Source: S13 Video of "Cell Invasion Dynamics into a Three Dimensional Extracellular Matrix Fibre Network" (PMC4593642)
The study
The authors build a computer model of how a cell and its filopodia enter a 3D network of matrix fibres, and compare it with live confocal imaging of human umbilical vein endothelial cells (HUVECs) sprouting into collagen I gels in microfluidic devices, in medium with VEGF and S1P.

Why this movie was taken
It is one of the experiments on mechanical interaction between filopodia and the gel. Fluorescent beads 200 nm across are embedded in the collagen as position markers. Single panel, 3D view with a grid box: the cell is green (probably cytosolic GFP; not stated for this movie) and the beads are red. Thin coloured lines on some beads appear to be tracks, coloured by the "Time" bar at bottom right. No treatment comparison is shown; the gel's polymerization pH is not stated. 30 frames, about 1 min apart on average; the clock runs from 0 to about 29 min 55 s. Scale bar 5 µm.

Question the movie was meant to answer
Do beads in the gel around the filopodia move over time, and if so, where, in which direction, and how does this relate to what the filopodia are doing?

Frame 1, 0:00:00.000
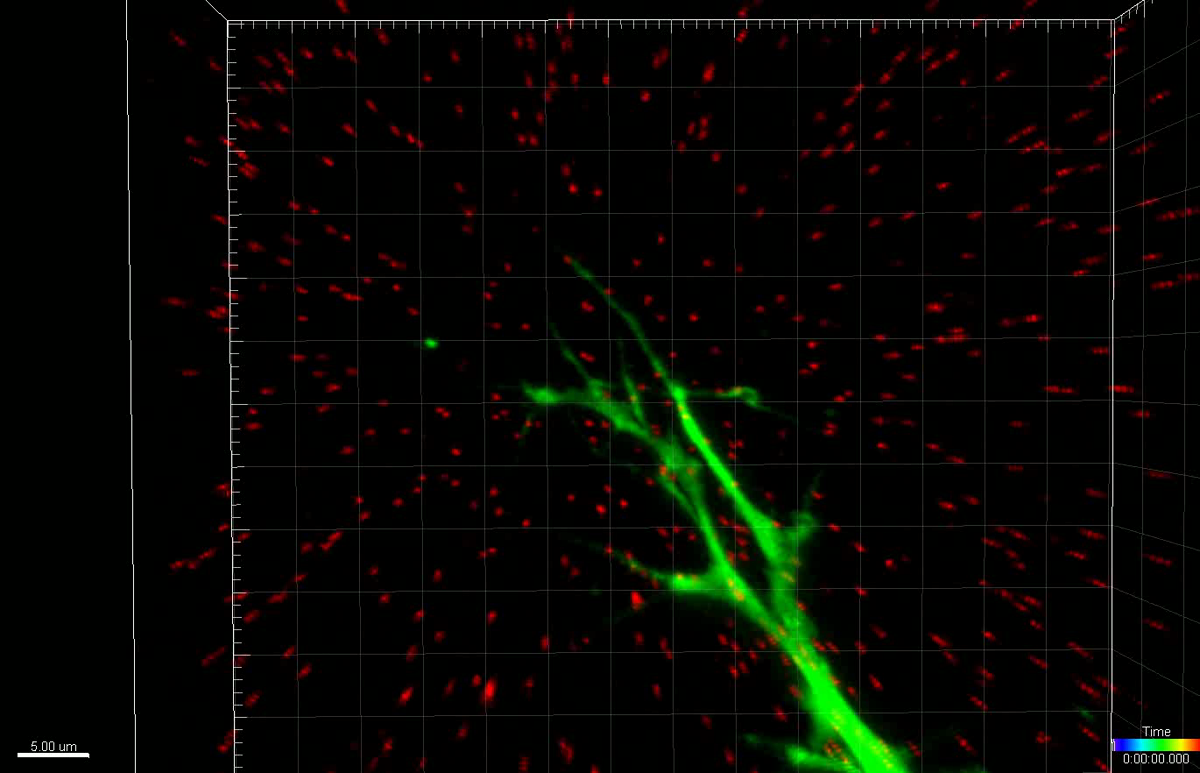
A HUVEC is invading collagen I from a sprout, pushing a tapering process into a fibre network that it must both grip and squeeze through. In endothelial cells generally, VEGF drives actin polymerization that extends filopodia; integrins at their tips and shafts bind collagen, and actin retrograde flow with myosin II pulls on those attachments. Because the fibres are linked, a pull should travel through the gel. The 200 nm beads, if held in the mesh, report that local displacement: inward motion would mean traction, outward motion pushing or release, and no motion weak coupling or a stiff gel.

At the start the cell is already well extended and branched. Its thick stalk splits into two main arms: one straight and bright, ending in a long thin filopodium, the other dimmer and fanning into several fine protrusions. Shorter side branches leave the stalk and arms, and one ends in a hook, perhaps bent around a fibre, though the collagen itself is unlabelled. The straight arm could be under tension, but shape alone cannot show this. Beads lie throughout the gel and look more crowded beside the stalk and between the arms, possibly because earlier pulling compacted the matrix, although overlapping depths could contribute. No tracks have formed, so this is the reference state.

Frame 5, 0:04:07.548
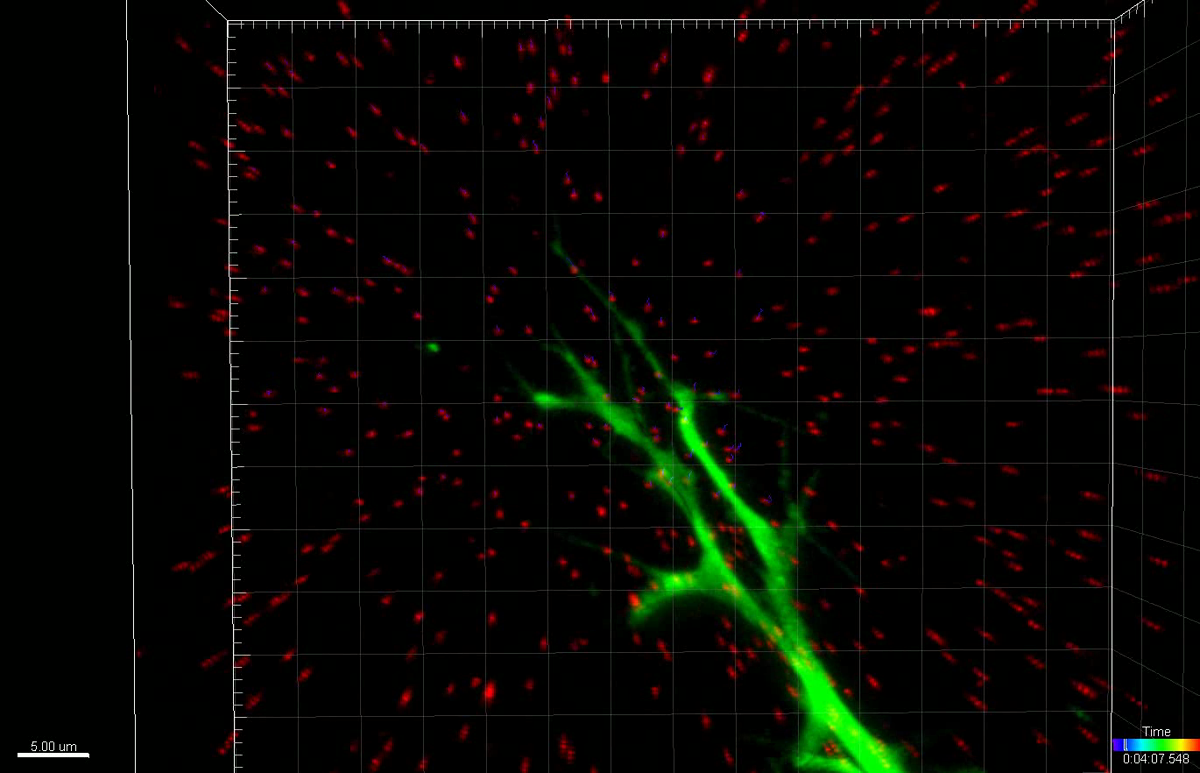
The cell is remodelling its protrusions while the gel around its forward arms begins to shift inward, as expected if the cell is pulling. Short tracks, well under a micrometre to about one micrometre long, have appeared around and ahead of the arms. Beside the straight arm, most beads sit on the cell-facing, rearward side of their trails, having moved toward the arm and its base. Actomyosin pulling through integrin-bound collagen would explain this, although a small drift of the whole sample could contribute. Missing tracks elsewhere do not prove stillness, since only some beads may be tracked.

The leading filopodium lengthens slightly, while the hooked branch loses its hook and thins and the stump on the straight arm shrinks. Fine filopodia appear beside both. In the last minute, the lower side branch suddenly puts out a broad curved lobe, probably by rapid actin assembly or cytoplasmic flow into a new gap. The straight arm also develops a bend near its side branch, so it is not simply a taut cable.

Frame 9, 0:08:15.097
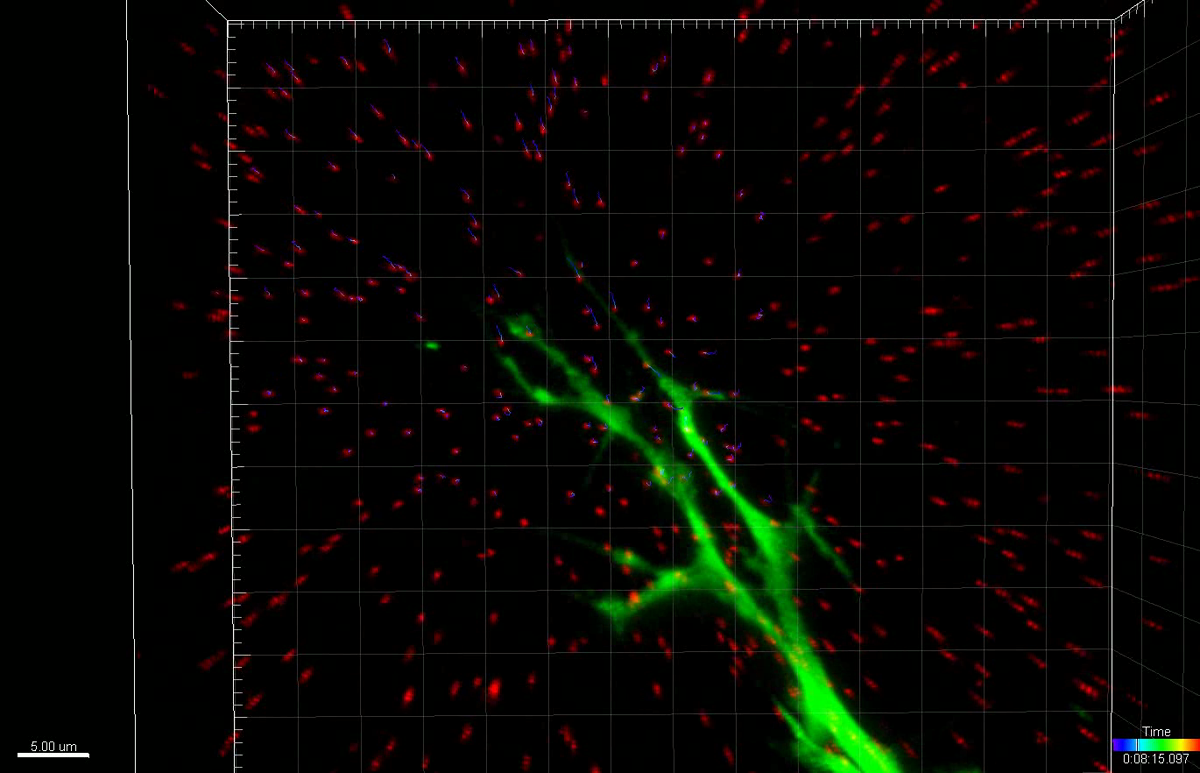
The cell's pull on the collagen now reaches well beyond its tips. Ahead of the straight arm, beads have moved about 0.9 µm toward the cell since the start, with the longest trails, near 1.5 µm, beside the leading filopodium. Even gel more than 10 µm past its tip has shifted by roughly 0.7 µm. Many beads on the opposite flank barely move, which weakens my earlier suggestion of whole-sample drift, though a local gel shift driven from elsewhere remains possible. Linked fibres carrying tension from the cell would explain this reach.

The leading filopodium dims toward its tip. Its swelling slips rearward by only about 0.2 µm, while beads ahead move inward by a further 0.4 µm. That fits an attached filopodium drawing in matrix, probably through actin retrograde flow and myosin II.

Meanwhile the dimmer arm lengthens two branches forward, one gaining a lobed end, so the cell advances and pulls at once. The lower side branch extends past a bright bead that hardly moves, suggesting that its growth there displaces little matrix.

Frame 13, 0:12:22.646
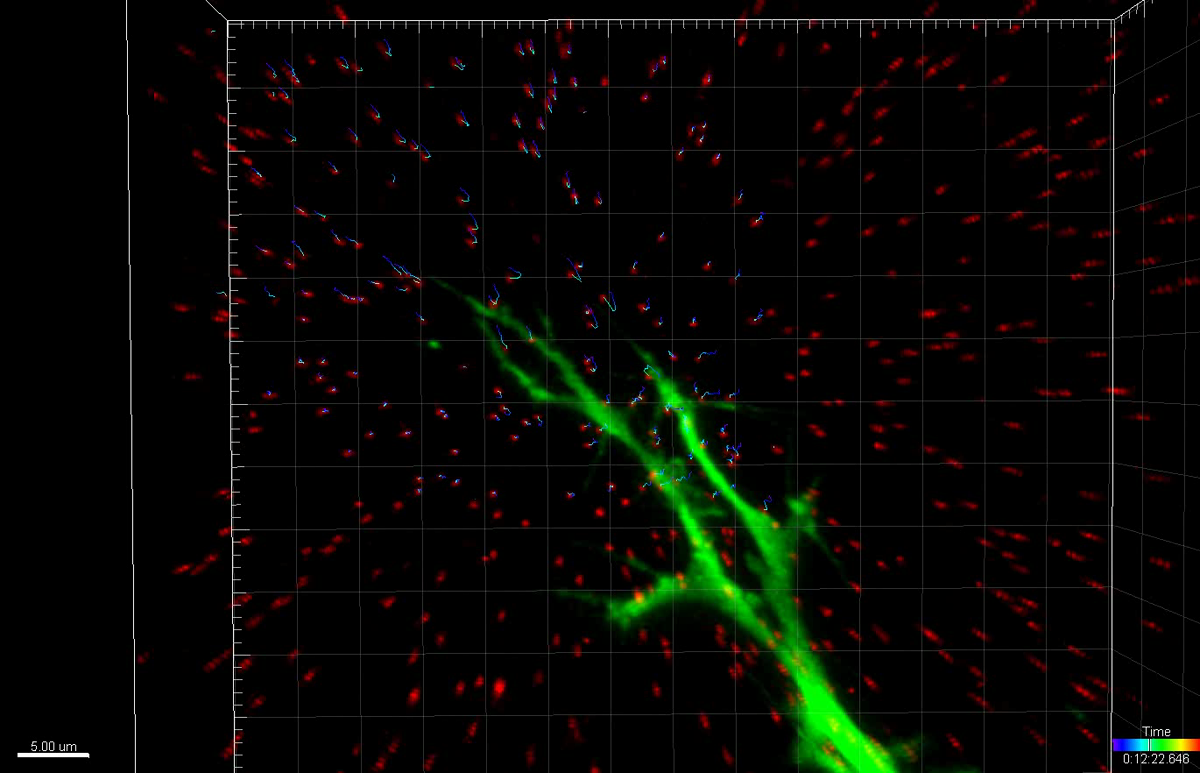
The gel springs partway back as the straight arm loses its grip. Its leading filopodium had already been failing: over three minutes it shortens by roughly 4 µm and its swelling slides about 2 µm back, yet beads ahead do not recoil and even creep slightly inward. In the last minute the bright filopodium collapses by another 3–4 µm, leaving only a faint thread, and bead trails ahead turn from straight to hooked. A bead near the former tip moves outward by nearly 1 µm, and more distant ones by roughly 0.3–0.5 µm.

Elastic recoil after adhesions detach is the likeliest cause, and it supports the earlier reading of tension. Because losing the far tip released nothing, the load was probably carried by adhesions nearer the arm. In the same minute, beads beyond the lower side branch move about 0.2 µm toward it, so the whole gel did not simply shift. One-minute sampling cannot show whether the final detachment came first.

Most beads do not return to their starting points, so residual traction or lasting fibre rearrangement probably remains. Meanwhile, the dimmer arm's lobed end becomes a thin filopodium, reaching beads that stay displaced toward it.

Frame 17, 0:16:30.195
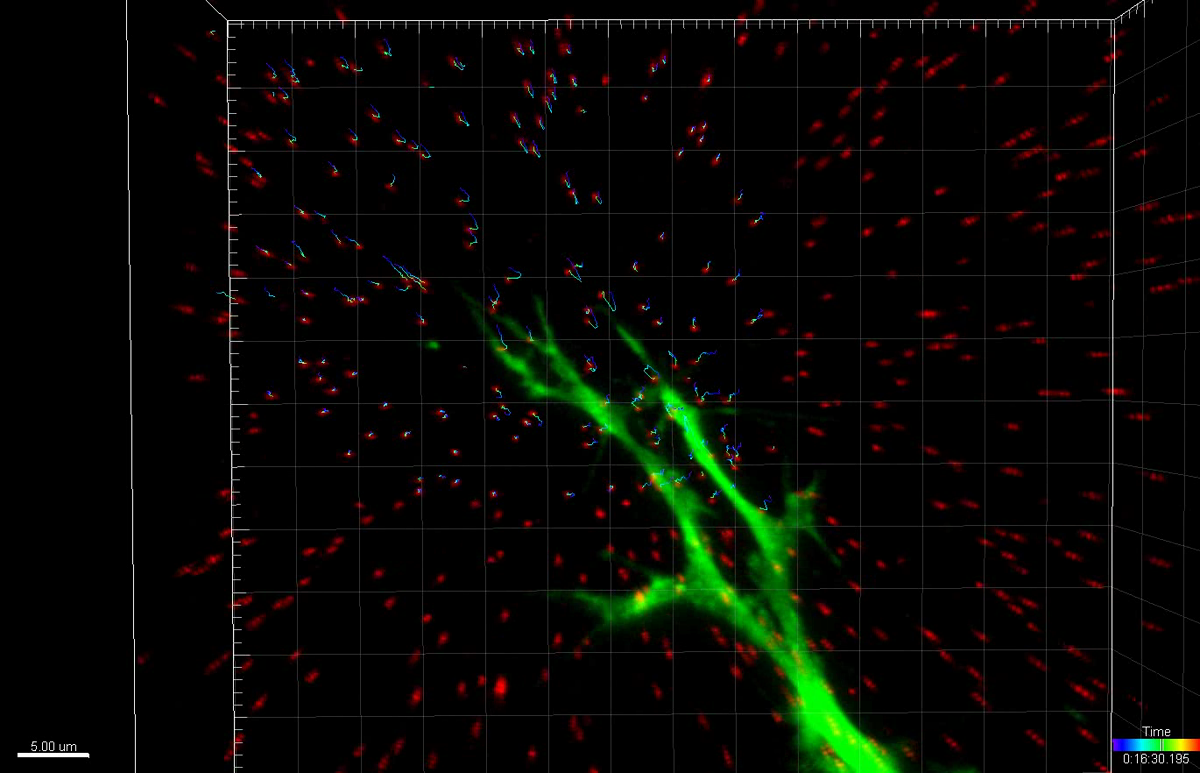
The cell is renewing its search for a grip while the gel finishes relaxing into a partly displaced state. Beads ahead of the straight arm drift outward by roughly another 0.2 µm until about 14.5 min and then stop, consistent with a slower, viscoelastic tail to the recoil. The arm keeps a blunt, bright end with a faint thread still lying along the old line. In the last minute it sends a filopodium about 4 µm forward along that line, so the surviving thread probably served as its template, with rapid actin assembly or inflowing cytoplasm thickening it. Beads ahead barely respond, so extension itself seems to push the matrix little, and renewed pulling is not yet evident.

The dimmer arm trades one protrusion for another: its foremost filopodium shortens by roughly 2 µm while a neighbouring branch lengthens. Beads by the shortened tip do not spring outward; they stay put or creep slightly inward. Remaining adhesions, a tip too thin to see, or lasting fibre rearrangement could hold them.

The lower side branch briefly puts out a fork, then largely withdraws it, suggesting that it failed to stabilize.

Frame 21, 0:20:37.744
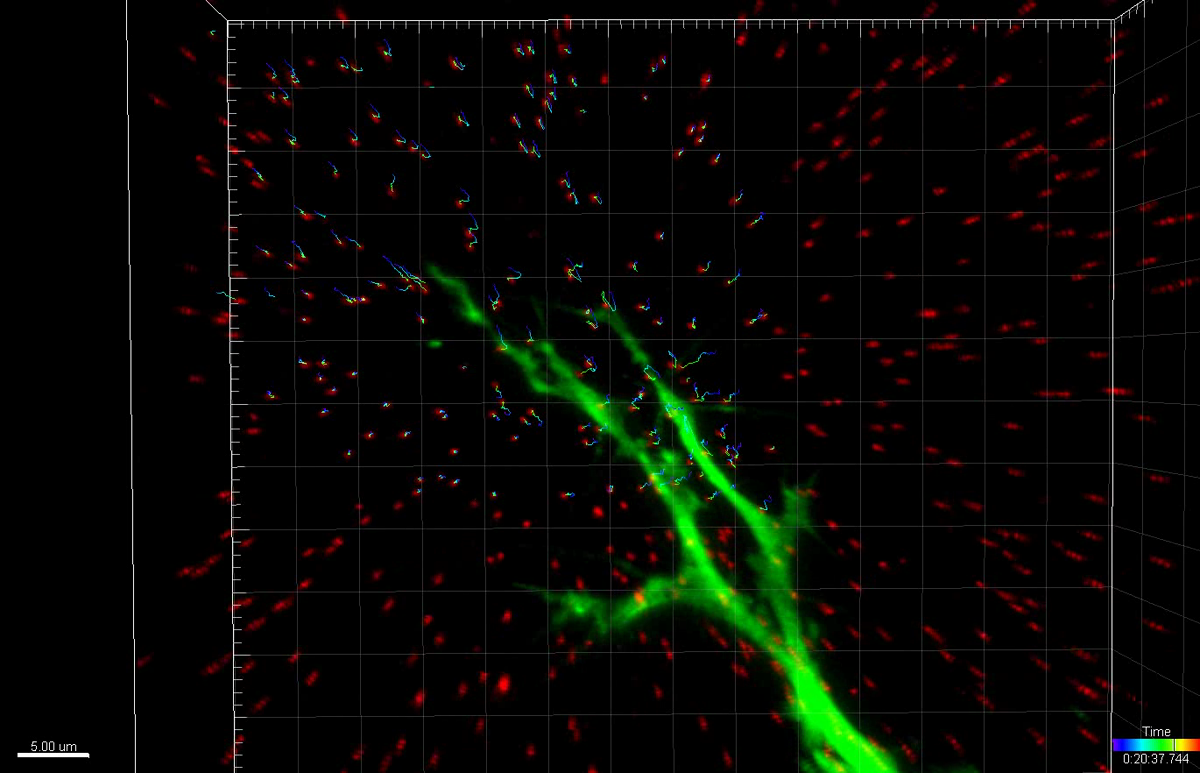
The cell keeps probing, and the straight arm begins to take hold of the gel again. Beads ahead of it, which had stopped recoiling, creep back toward the cell by about 0.2 µm, half of it in the last minute, when nearly all move inward together. The arm's new filopodium is by then straight, with a fine, bent tip among them, so a weak renewed grip is likely.

The clearest pull is beside this arm. A faint side protrusion grows out to one bead and overlaps it; over the next two minutes the bead travels back along the protrusion, moving about 1 µm toward the arm in all. A filopodium catching a fibre and hauling it in would look like this.

The dimmer arm's foremost filopodium first swells at its end, then thins and regrows by 2–3 µm to the beads with the longest inward trails, while its neighbouring branch shortens. Those beads hardly move, strengthening the view that extension pushes the matrix little.

The lower side branch balloons forward, partly collapses, then leaves a ragged end with thin filopodia, probably reflecting rapid actin turnover.

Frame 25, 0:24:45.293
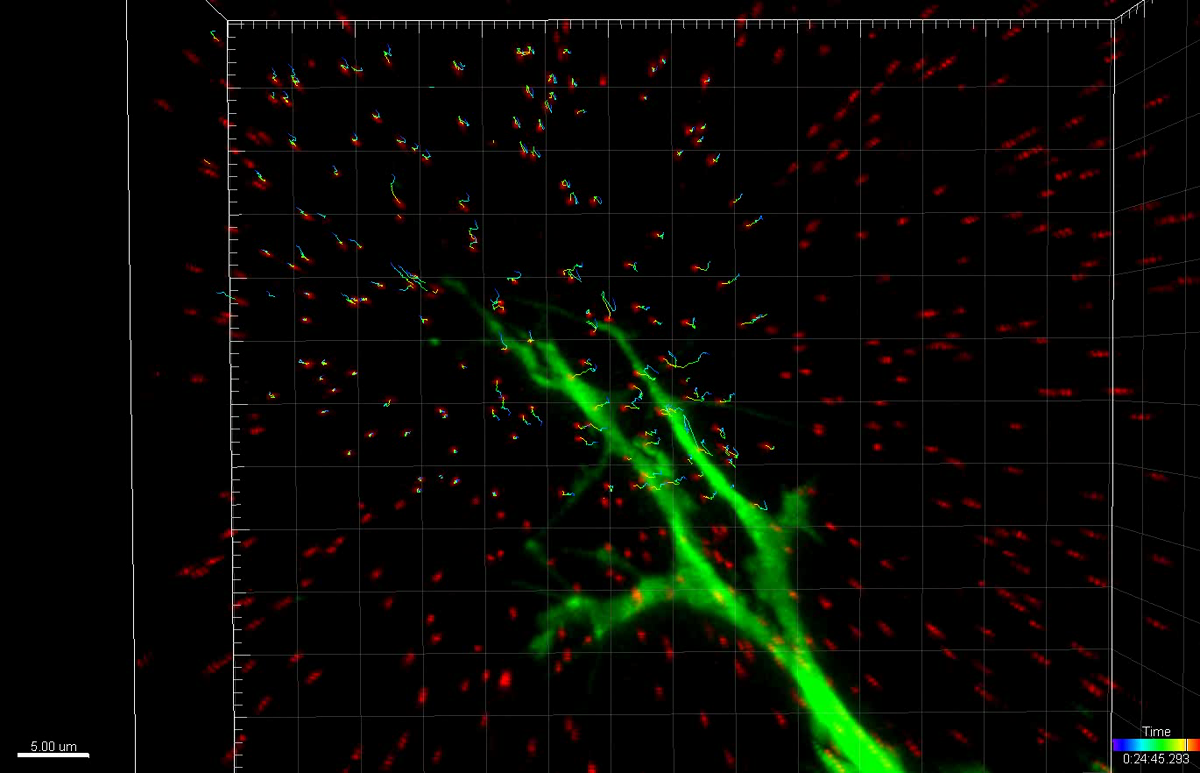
The cell is pulling again, strongly between its arms and gently on the gel ahead. Beads between the arms end up about 0.5 µm closer to the dimmer arm, some nearly 0.8 µm, and the bead outside the straight arm keeps moving toward it. Adhesions along the shafts could haul nearby fibres sideways, although the arms themselves may also shift them.

Ahead of the straight arm, beads creep inward together by a further 0.25 µm or so. With the earlier creep, this regains most of what the recoil gave back, as expected if the regrown filopodium has re-engaged the fibres. Trails look shorter only because the oldest segments have dropped from the display. The dimmer arm's foremost filopodium thins, withdraws and then partly regrows, while a bead by its tip moves about 0.7 µm inward; more distant beads do not follow, so that grip is local.

Meanwhile, the dimmer arm grows a slender side filopodium several micrometres long, near beads that hardly move. The lower branch rebuilds its ragged end into blunt, forked lobes, and beads beyond it shift roughly 0.3 µm toward the branch.

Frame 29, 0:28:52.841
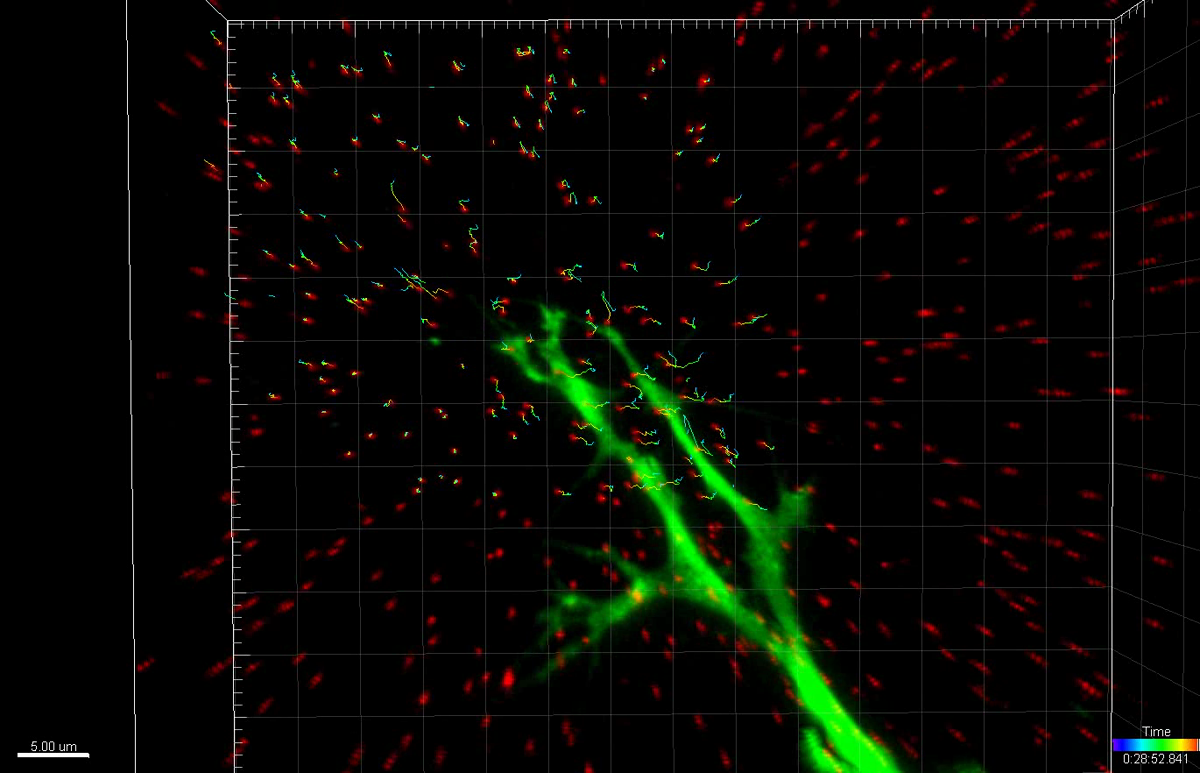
The dimmer arm now trades reach for bulk, and its retraction appears to tow nearby matrix inward. Its foremost filopodium fades and withdraws by about 4 µm, while a neighbouring branch swells and advances roughly 2 µm, leaving two blunt, lobed ends. Beads just beyond the withdrawn tip do not recoil: the one already moving inward goes a further 0.8 µm or so, mostly in the first two minutes. A filopodium still bound to collagen while actin flow draws it back would explain this, unlike the outward recoil after the straight arm's release. This revives a direct role for this filopodium in moving those beads, though other adhesions could contribute.

Beads between the arms shift another 0.3 µm toward the dimmer arm, while those ahead of the straight arm stop creeping inward and the bead outside it nearly pauses, so the pull is local again. The straight arm's fine tip fades, and the dimmer arm's slender side filopodium shrinks to a stump, suggesting that neither stabilized. The lower branch splits into thinner prongs; one extends toward a large, bright bead farther out, which moves only about 0.3 µm, toward the branch, so extension does not push it away.

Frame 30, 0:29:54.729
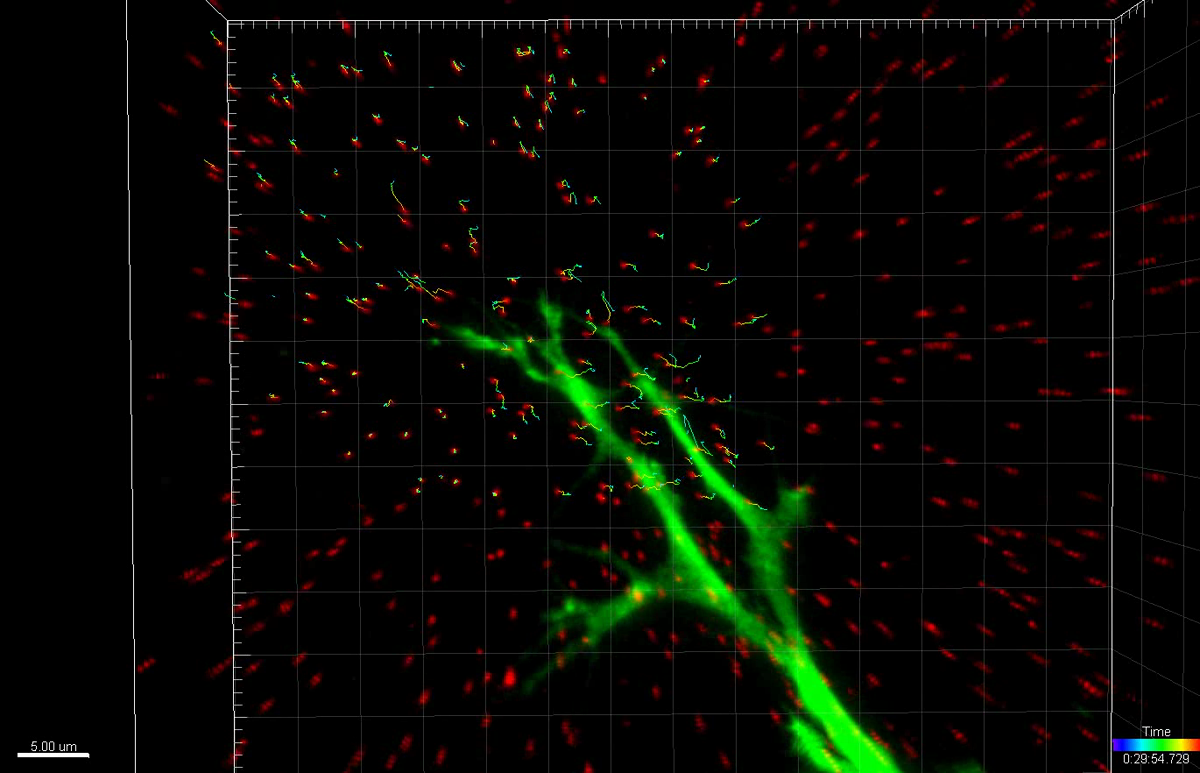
The dimmer arm rapidly re-extends where it had just pulled back, again without pushing the gel noticeably. Its outer lobed end sends a tapered process sideways by about 4–5 µm in one minute, while its forward lobe lengthens by roughly 1 µm. Actin assembly, perhaps with cytoplasm flowing into a surviving thin protrusion, could supply this speed. Nearby beads, including those with the longest inward trails, barely move, so this growth neither shoves the matrix nor releases its displacement.

The lower branch draws its fanned prongs together while keeping a thin one directed toward the large bright bead, which stays put in this minute.

The movie ends with the gel drawn in from several sides. Compared with the start, beads ahead of and outside the straight arm sit about 0.8–1.1 µm nearer the cell, those beyond the lower branch about 1.3 µm nearer it, and those between the arms about 1.4 µm toward the dimmer arm, some over 2 µm. The remaining flanks moved only 0.3–0.4 µm. The cell therefore gathered matrix toward itself, quickly early on and then slowly and locally; most later extensions moved beads little. Whether continuing tension or rearranged fibres holds this displacement cannot be separated here.

